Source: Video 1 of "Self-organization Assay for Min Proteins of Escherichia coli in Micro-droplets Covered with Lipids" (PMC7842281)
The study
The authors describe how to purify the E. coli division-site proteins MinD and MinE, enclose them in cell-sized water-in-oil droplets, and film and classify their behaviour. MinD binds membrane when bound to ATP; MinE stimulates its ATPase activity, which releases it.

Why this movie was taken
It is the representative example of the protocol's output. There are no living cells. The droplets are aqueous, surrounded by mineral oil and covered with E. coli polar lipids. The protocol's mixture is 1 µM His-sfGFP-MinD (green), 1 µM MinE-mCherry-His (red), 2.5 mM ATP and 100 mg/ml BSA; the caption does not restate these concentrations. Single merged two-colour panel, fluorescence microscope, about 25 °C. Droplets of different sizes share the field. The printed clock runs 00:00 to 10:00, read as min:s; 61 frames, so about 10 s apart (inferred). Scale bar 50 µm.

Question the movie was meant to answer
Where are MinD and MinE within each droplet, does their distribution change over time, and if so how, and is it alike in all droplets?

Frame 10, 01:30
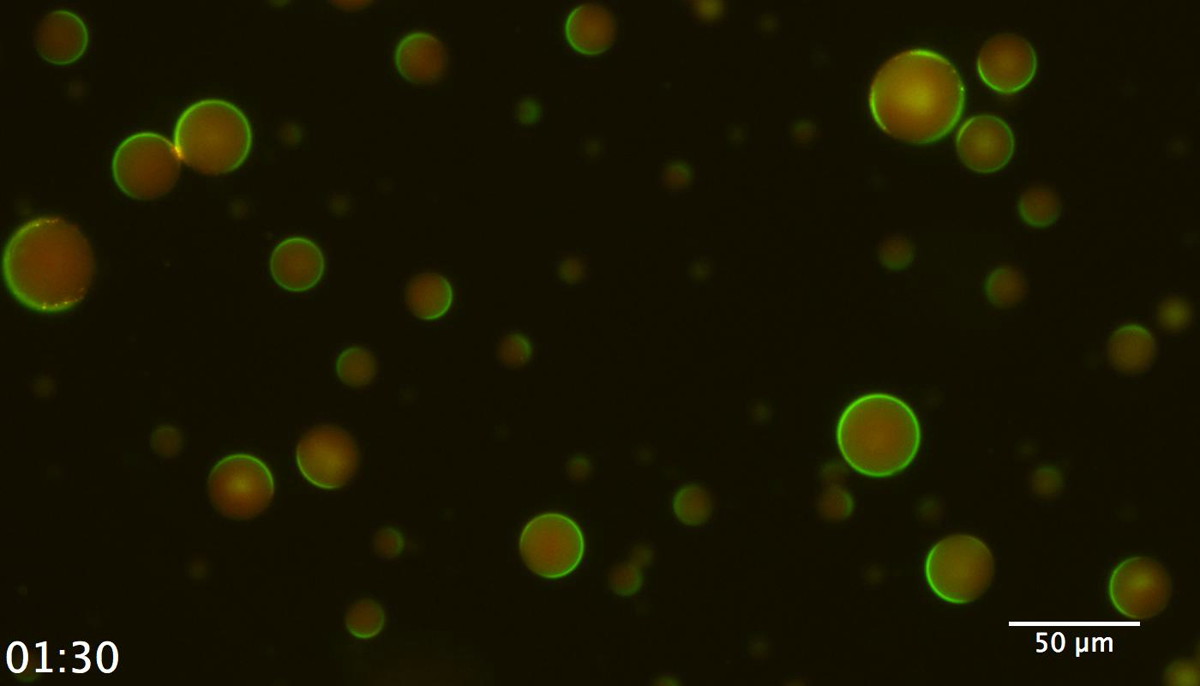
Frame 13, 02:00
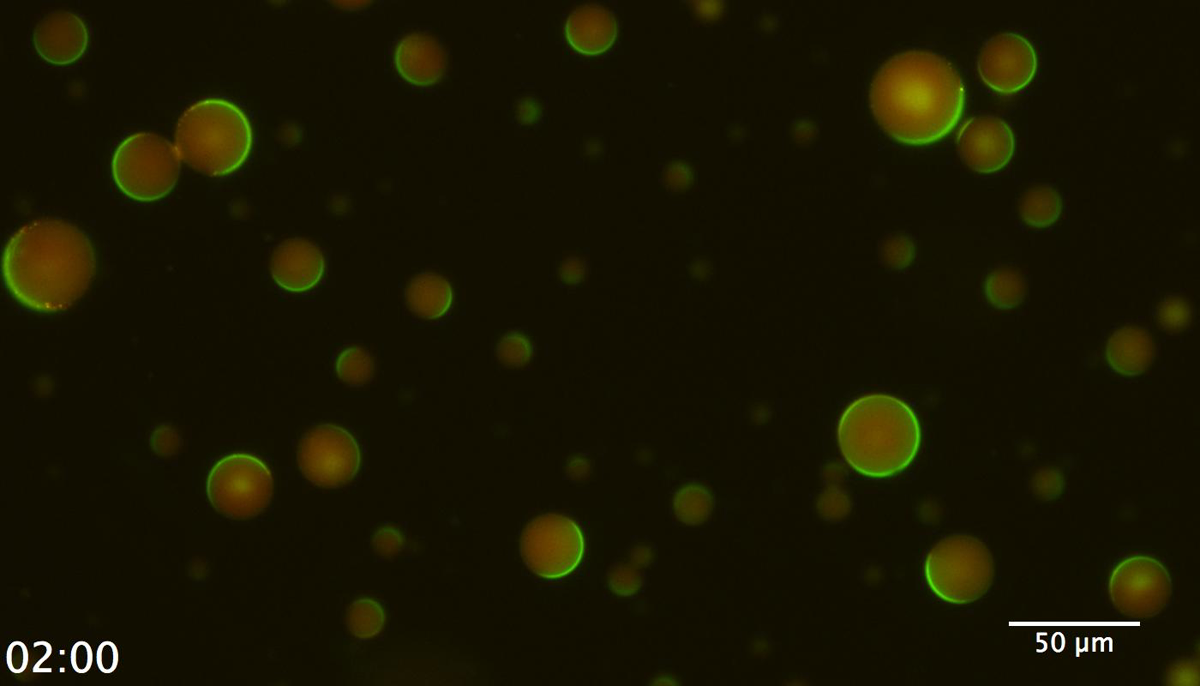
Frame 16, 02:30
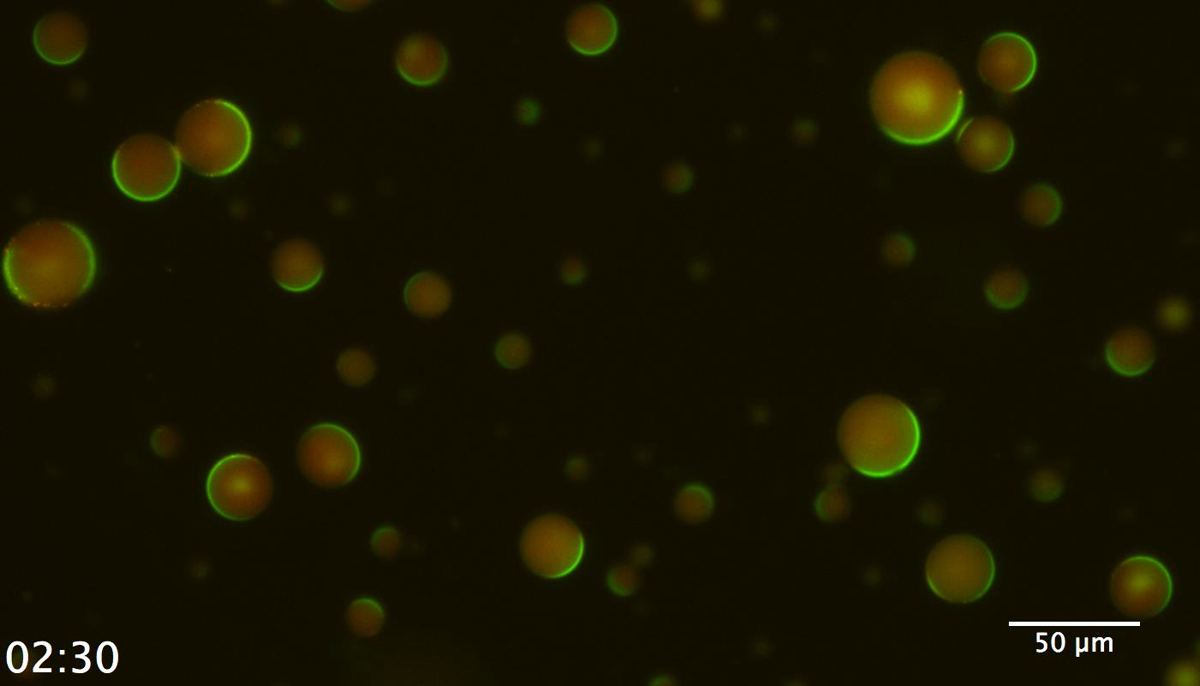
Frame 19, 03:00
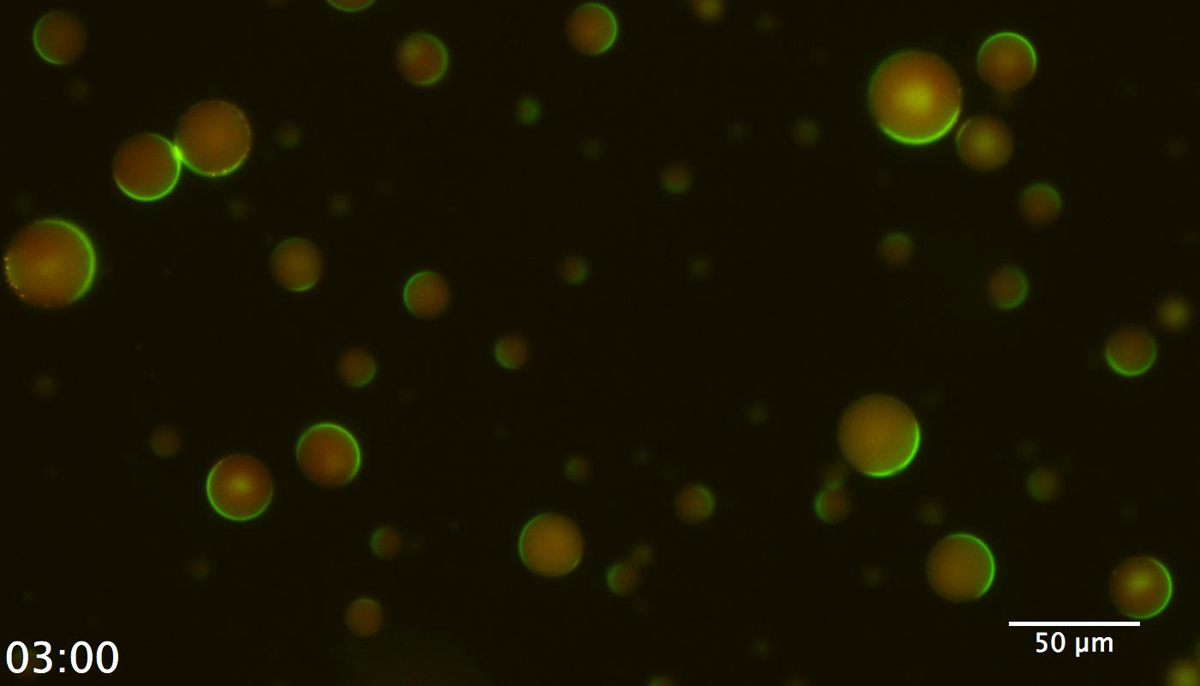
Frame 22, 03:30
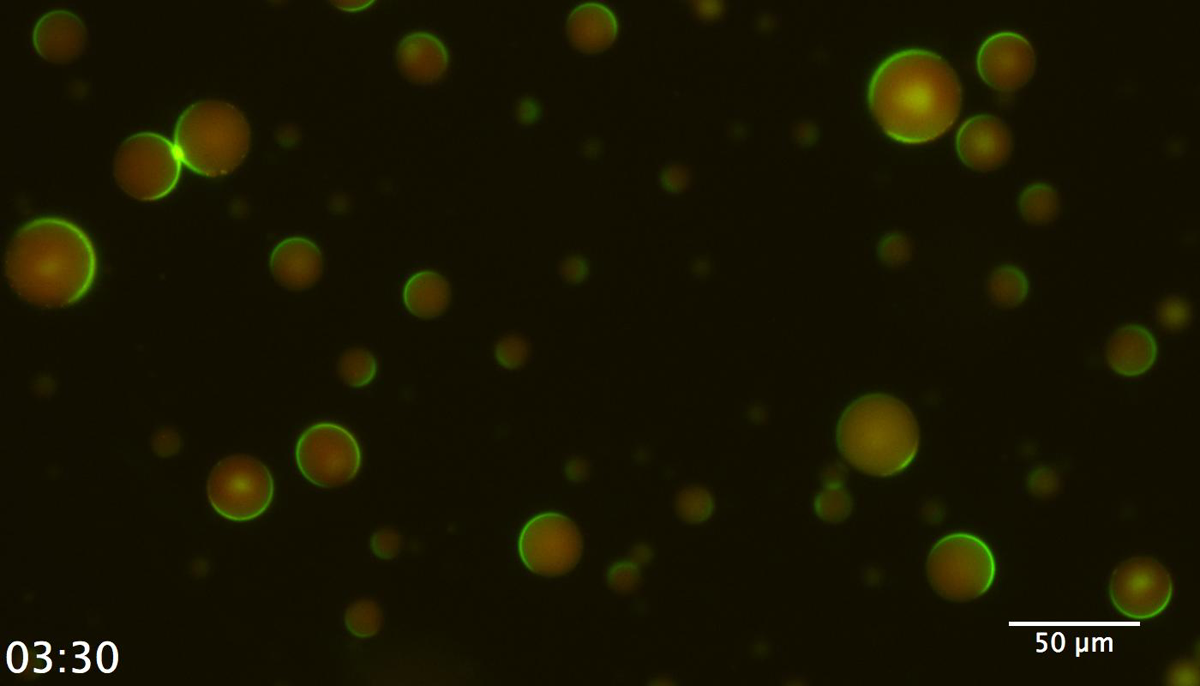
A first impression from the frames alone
The two half-cycles of a switching droplet differ: one goes through a full MinD ring, the other through a nearly bare rim. Seen: in the droplet right of the large left one, top-to-bottom exchange passes through an even sfGFP-MinD ring at about 01:30, 04:50 and 08:30, while bottom-to-top exchange passes through a weak or nearly bare rim at about 03:00, 06:30 and 10:00. In the lower large right-hand droplet, upper-left to lower-right goes through a near ring (about 01:30, 05:30, and again closing at 10:00), while lower-right to upper-left goes through a nearly empty rim with a brighter lumen (about 03:40, 08:00). The notes call the ring a recurring stage but do not say that it belongs to only one direction. Established: an ideal pole-to-pole oscillation has equivalent half-cycles, so membrane-bound MinD should vary twice per period. Inference: either a whole-droplet pulse of binding and release is superimposed on the polar oscillation, or the poles differ, or a wave circles in a plane tilted to the focal plane and crosses by the near cap on one pass and the far cap on the other. The last reading would mean that some switchers are really circlers.

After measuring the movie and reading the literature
Some "switching" droplets may be tilted circling waves
In 11 droplets where a bacterial protein seems to jump between two sides, one jump passes through a fuller bright ring than the return, a timing expected if a wave is circling the droplet and is being watched edge-on, although this was not seen in three dimensions.

In cell-sized droplets, MinD appears either to run round the edge or to jump between two sides. The first reader noticed that two jumping droplets cross one way through a full ring and the other way through a nearly bare rim. A standing wave lying in the image plane should cross alike both ways.

What is seen. The smaller droplet's rim peaks at 80, 270 and 490 s and falls to about half at 190 and 390 s; the larger peaks at 100 and 340 s and dips at 210 and 470 s. Once-per-cycle modulation exceeds twice-per-cycle in 24 of 24 droplets and is strongest in the 11 switch-like ones. Their phases are independent, so lamp or focus changes do not explain it.

What is inferred. If a cap circles in a tilted plane, the hidden out-of-plane motion should appear in the rim total a quarter-cycle out of step with the swing. It does so within 33 degrees in 11 of 11 switchers. A simulated standing wave with a tilted axis is 90 degrees away from this. Modulation shrinks as paths become round (rho -0.77). Of 15 droplets that began switch-like, 13 became rounder, 14 lost modulation and 12 did both, with the modulation-to-geometry slope unchanged (0.32 to 0.30). Switchers are not faster than circlers (208 against 193 s), although the protocol gives standing waves the faster rate.

What counts against it. The phase is biased by +14 degrees; one droplet began on the standing-wave side; the phase is uninformative in the 13 rounder droplets. Total light swings up to 23%, but my model with assumed optics gives only 8-11%. The lumen centre is antiphase in 6 of 11 and in phase in 5 of 11, which neither the model nor a simple pulse explains fully. No optical sections exist, so the position of MinD at the bare stage is untested.

The chief rival is a pulse of binding and release locked to a true standing wave. Pulsing, then pole-to-pole, then travelling is the reported start-up order. I put tilt at about 70% and pulse at about 20%.

The source paper classifies single-plane movies and mentions neither asymmetry nor tilt in the parts read; all four figures and the supplement were opened. The nearest paper opened, PMC6667215, describes the modes and their order; I found no account of the two unequal crossings there or in passages of four others. What remains new is a simple one-plane check, supported here by one movie.

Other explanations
A. Pulse of binding and release locked to a true pole-to-pole oscillation: about 20%, not excluded. For: pulsing, pole-to-pole, then travelling is the published start-up order (PMC6667215), so a fading pulse also fits the time course; the lumen centre brightens at the bare stage in 6 of 11. Against: the lumen is in phase with the rim in 5 of 11; it needs near-quadrature in 11 of 11 and an unchanged modulation-to-geometry slope as paths round.
B. Standing wave with its axis tilted out of the plane: about 2% as a general cause. Simulated phase is 90 degrees from that observed; T1 early on (+81) is the one case that would fit.
C. Unequal poles in the plane: about 2%. Makes poles unequal, not the two crossings; static dipole in D1 is 4.8 against 51.
D. Focus, lamp, saturation or encoding: about 1%.
E. A lopsided or mixed standing/travelling three-dimensional wave: about 5%. Could explain the +14 degree bias; untested.
The near/far optical difference (defocus, refraction) is part of the favoured reading and rests on assumed optics.

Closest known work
Nearest: PMC6667215 (opened, passages). Same droplets and tagged proteins; travelling and pole-to-pole patterns from circumference kymographs; pulsing to pole-to-pole to travelling at start-up (Fig. 9 and videos not viewed). Left as new: the two crossings differ, the rim total is in quadrature, and its size follows the path's roundness; tilt as a reason for a standing look.
PMC9177070 (opened, passages): standing/travelling mode selection with untagged proteins, standing 54 s against travelling 93 s; its 3D simulation rotates the wave to the equator before taking phase. No tilt analysis found in passages read.
PMC5217063 (opened, passages): oscillations as truncated spirals in chambers; a real confinement effect, not viewing angle.
PMC6823393 (opened, passages): pulsing, pole-to-pole and circling in liposomes, mode switching, rim and lumen traces; no half-cycle asymmetry found.
PMC13116265 (opened, passages): wave size scaling; no tilt analysis found.
The 2016 droplet paper (Zieske) and 2018 vesicle paper (Litschel) did not come up in the searches and were not read.

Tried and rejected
- First period search picked doubled periods in several droplets; repeated at 140-280 s.
- Rim-radius drift as near/far test: common drift and lumen haze dominate; not used.
- Shared direction of the ring crossing: not clustered, p about 0.27, n=11.
- Lumen phase against radius as focus test: rho -0.55, p=0.08.
- Change in modulation against change in axis ratio, all 24: rho -0.35, p=0.09, not significant.
- Period: switchers slightly slower (p=0.007); seven converters slow from 205 to 220 s on average (p=0.03), so period is not constant.
- Phase test in the 13 rounder droplets: 8 within 45 degrees, uninformative.
- Three of the 15 starters (L1, a, o) do not show both rounding and fading: L1 gained modulation, a and o did not round.
- Two of the smallest droplets were left out of the Fourier tests.

